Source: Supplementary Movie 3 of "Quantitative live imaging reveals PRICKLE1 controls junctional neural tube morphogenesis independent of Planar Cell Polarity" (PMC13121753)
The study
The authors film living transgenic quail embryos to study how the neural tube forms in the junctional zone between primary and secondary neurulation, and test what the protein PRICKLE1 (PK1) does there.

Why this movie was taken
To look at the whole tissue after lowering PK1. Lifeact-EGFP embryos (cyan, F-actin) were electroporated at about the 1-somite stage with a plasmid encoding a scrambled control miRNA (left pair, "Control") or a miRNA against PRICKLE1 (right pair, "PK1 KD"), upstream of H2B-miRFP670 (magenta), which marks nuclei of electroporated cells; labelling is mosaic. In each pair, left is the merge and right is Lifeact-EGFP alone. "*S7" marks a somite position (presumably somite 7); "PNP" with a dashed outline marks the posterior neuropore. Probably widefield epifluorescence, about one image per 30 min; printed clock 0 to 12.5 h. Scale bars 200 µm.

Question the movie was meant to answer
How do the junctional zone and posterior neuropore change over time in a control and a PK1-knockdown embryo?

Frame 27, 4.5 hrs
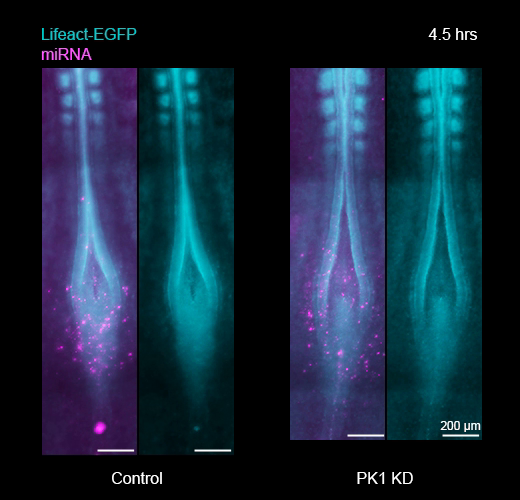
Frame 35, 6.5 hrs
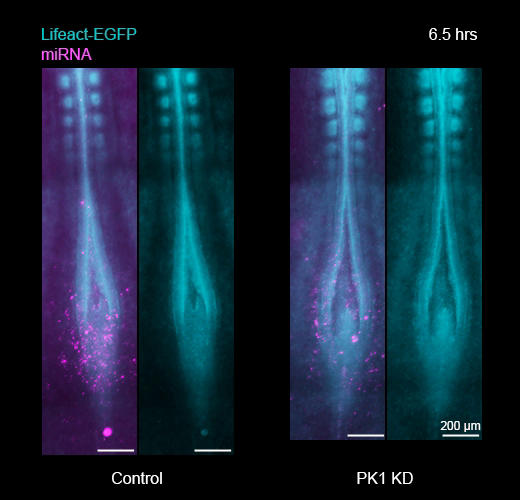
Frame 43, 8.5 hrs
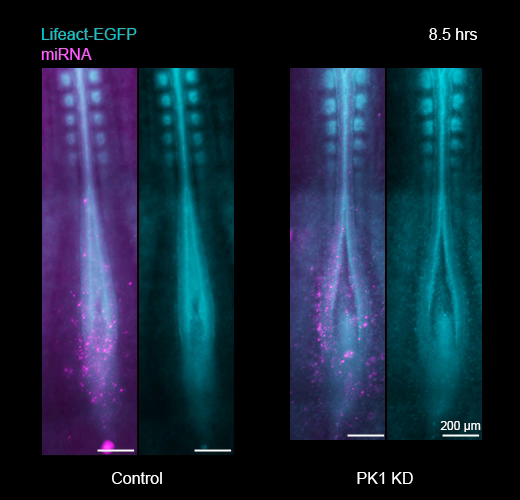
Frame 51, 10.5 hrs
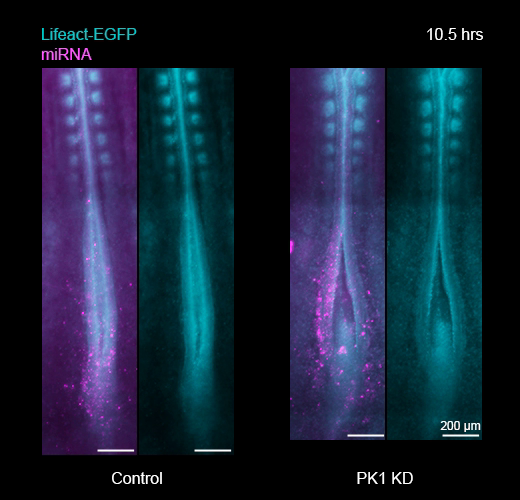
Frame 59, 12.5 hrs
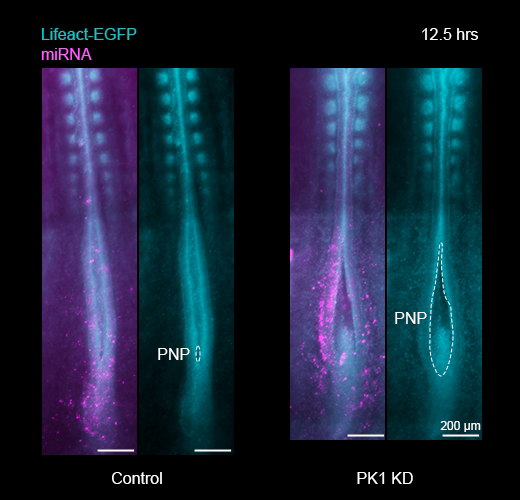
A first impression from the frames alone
The fold crowded with PK1-miRNA cells moves inward but forms its F-actin-bright edge late. Seen: the fold crowded with electroporated nuclei moves medially almost as far as its sparsely labelled partner, yet from about 8.5 to 10.5 h its bright inner edge stops about 150-200 µm short beside the plate. By 12.5 h it extends as a beaded line. Known: in other neurulating epithelia, apical actomyosin helps bend the plate, and planar polarity proteins can help organise it. Inference: PK1 may be needed for timely assembly of the fold-edge actin domain, while neighbouring tissue supplies enough force to carry the PK1-poor fold inward. Inward movement and edge assembly would then be separable. Tilt or focus could also dim one edge.

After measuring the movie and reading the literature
One neural fold's bright edge temporarily falls behind
In one quail embryo with lowered PRICKLE1, the neural fold holding more electroporated cells had a fainter and usually shorter actin-bright edge than its partner from 7 to 12 hours, but not earlier, and one embryo filmed as a flat image cannot show whether PRICKLE1 loss, fold shape or focus is the cause.

The tests that would decide the cause could not be run: there is no side-swapped or scrambled one-sided electroporation, no z-stack, and no second knockdown embryo in any movie. What follows concerns one embryo and one crowded side.

The neural folds flank an open plate in this PRICKLE1-knockdown embryo, and the left fold carries more electroporated nuclei. Its bright F-actin edge does fall behind. From 7 to 12 h the left ridge was weaker at 11 of 11 time points, 0.35-0.57 of the right over the last 150 µm. It ended 61-150 µm short at 11 of 11 points at a middle threshold, but only at 8 to 10 of 11 at other fixed thresholds and 7 or 9 of 11 at two relative ones. Extension by 12 h shows only at the lowest threshold.

Two parts of the description need changing. First, the edge is not simply late. At 4-4.5 h the crowded fold had the stronger and longer edge, although stripes may confuse those traces, and the two were close until about 6.5 h, despite a label bias already twofold. Second, the crowded fold moved 28 µm inward against 40 µm between 7 and 12 h, so movement and edge sharpening are less separate than proposed.

Does PRICKLE1 loss cause the stall? One uninjected embryo, Movie S1, also has one edge stronger at 8 of 8 time points, by 1.2-1.67 times. The knockdown difference is larger, but one baseline embryo sets no limit, and the movie's own control could not be traced after 5.5 h. Mean Lifeact beside the two edges is about equal during the lag, as if actin were spread in a shoulder rather than missing. A flatter or tilted wall would do that (inference). Against this, the left flank had been brighter earlier, so some real loss is possible.

The source paper cuts both ways. Knockdown cells fail to raise apical Lifeact, and converge less (Figs 7, 2). Yet PK1 is higher in medial than lateral cells, and actin cables are unchanged. Fig. 1k displays such an asymmetry, without comment in the passages I read; only neuropore area is plotted. Supplementary Fig. 1e may be the same embryo later.

That mosaic loss of a polarity protein weakens fold elevation is known from mouse Vangl2 (PMC7895924). What is left as new is a possible one-sided PRICKLE1 effect on the fold edge. I put geometry or focus at about 60% and a local PRICKLE1 effect at about 25%.

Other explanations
1. PK1 loss on the crowded side weakens apical actomyosin or local bending there (about 25%). For: weaker edge on the heavily labelled side at 11 of 11 points from 7 h; label fraction rises to 0.14 against 0.05; knockdown cells fail to raise apical Lifeact or constrict (Fig. 7h,i); they converge less (Fig. 2c), and the crowded fold moves less. Against: 1 embryo, 1 side; not behind at 4-5 h; actin-cable number and orientation unchanged in knockdown (Fig. 2i-k), though those are mediolateral cables, not the fold edge; PK1 and p-MLC are higher in medial than lateral cells.
2. A flatter left fold shows more nuclei to the objective, so label and edge share a geometric cause (about 5%). For: labelled area on the left more than doubles late. Against: the bias precedes the lag, and the right also roughly doubles.
3. Electroporation damage on the heavily labelled side (about 5%). Not separable; the control embryo is labelled more evenly by eye, so it is no matched control.
4. Tracing, display scaling or other causes (about 5%). Threshold dependence of the end point is real; display or bleaching cannot easily make a within-panel difference.

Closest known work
Nearest opened: PMC13121753 (source): same knockdown; apical Lifeact and constriction fail in single cells, convergence falls; it does not treat fold edges or sidedness. PMC7895924 (Galea 2021, opened by passages): mosaic Vangl2 deletion in mouse impairs neural fold elevation non-autonomously; same idea of a mosaic polarity-protein loss weakening folds; differs in gene and species, with no left-right edge comparison in the passages read. Left as new: only a possible one-sided PK1 effect on the fold's inner edge, in 1 embryo, cause untested. Seen as abstracts only: PMC5897727 (Vangl2 and late spinal closure), PMC4510849 (mouse spinal closure proceeds with F-actin assembly or myosin activity inhibited), PMC8126771 (actomyosin purse strings at the mouse hindbrain neuropore).

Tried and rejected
First tracing script failed. The 60%-of-anterior end point was erratic (from -216 to +377 µm at 7-12 h) and not relied on; the 25% end point was erratic in S1 (-272 to +144 µm). Control-embryo traces after 5.5 h hit the row limit or jumped ridges and are unusable; at 3-5.5 h six control points gave ratios 0.66-1.1, so the control does not test 7-12 h except by eye. Texture as a focus measure was inconclusive: fold texture was equal at 8.5-9.5 h and slightly lower on the left at 10.5-11.5 h. Splicing, display and bleaching were judged unlikely to cause a difference within one panel.

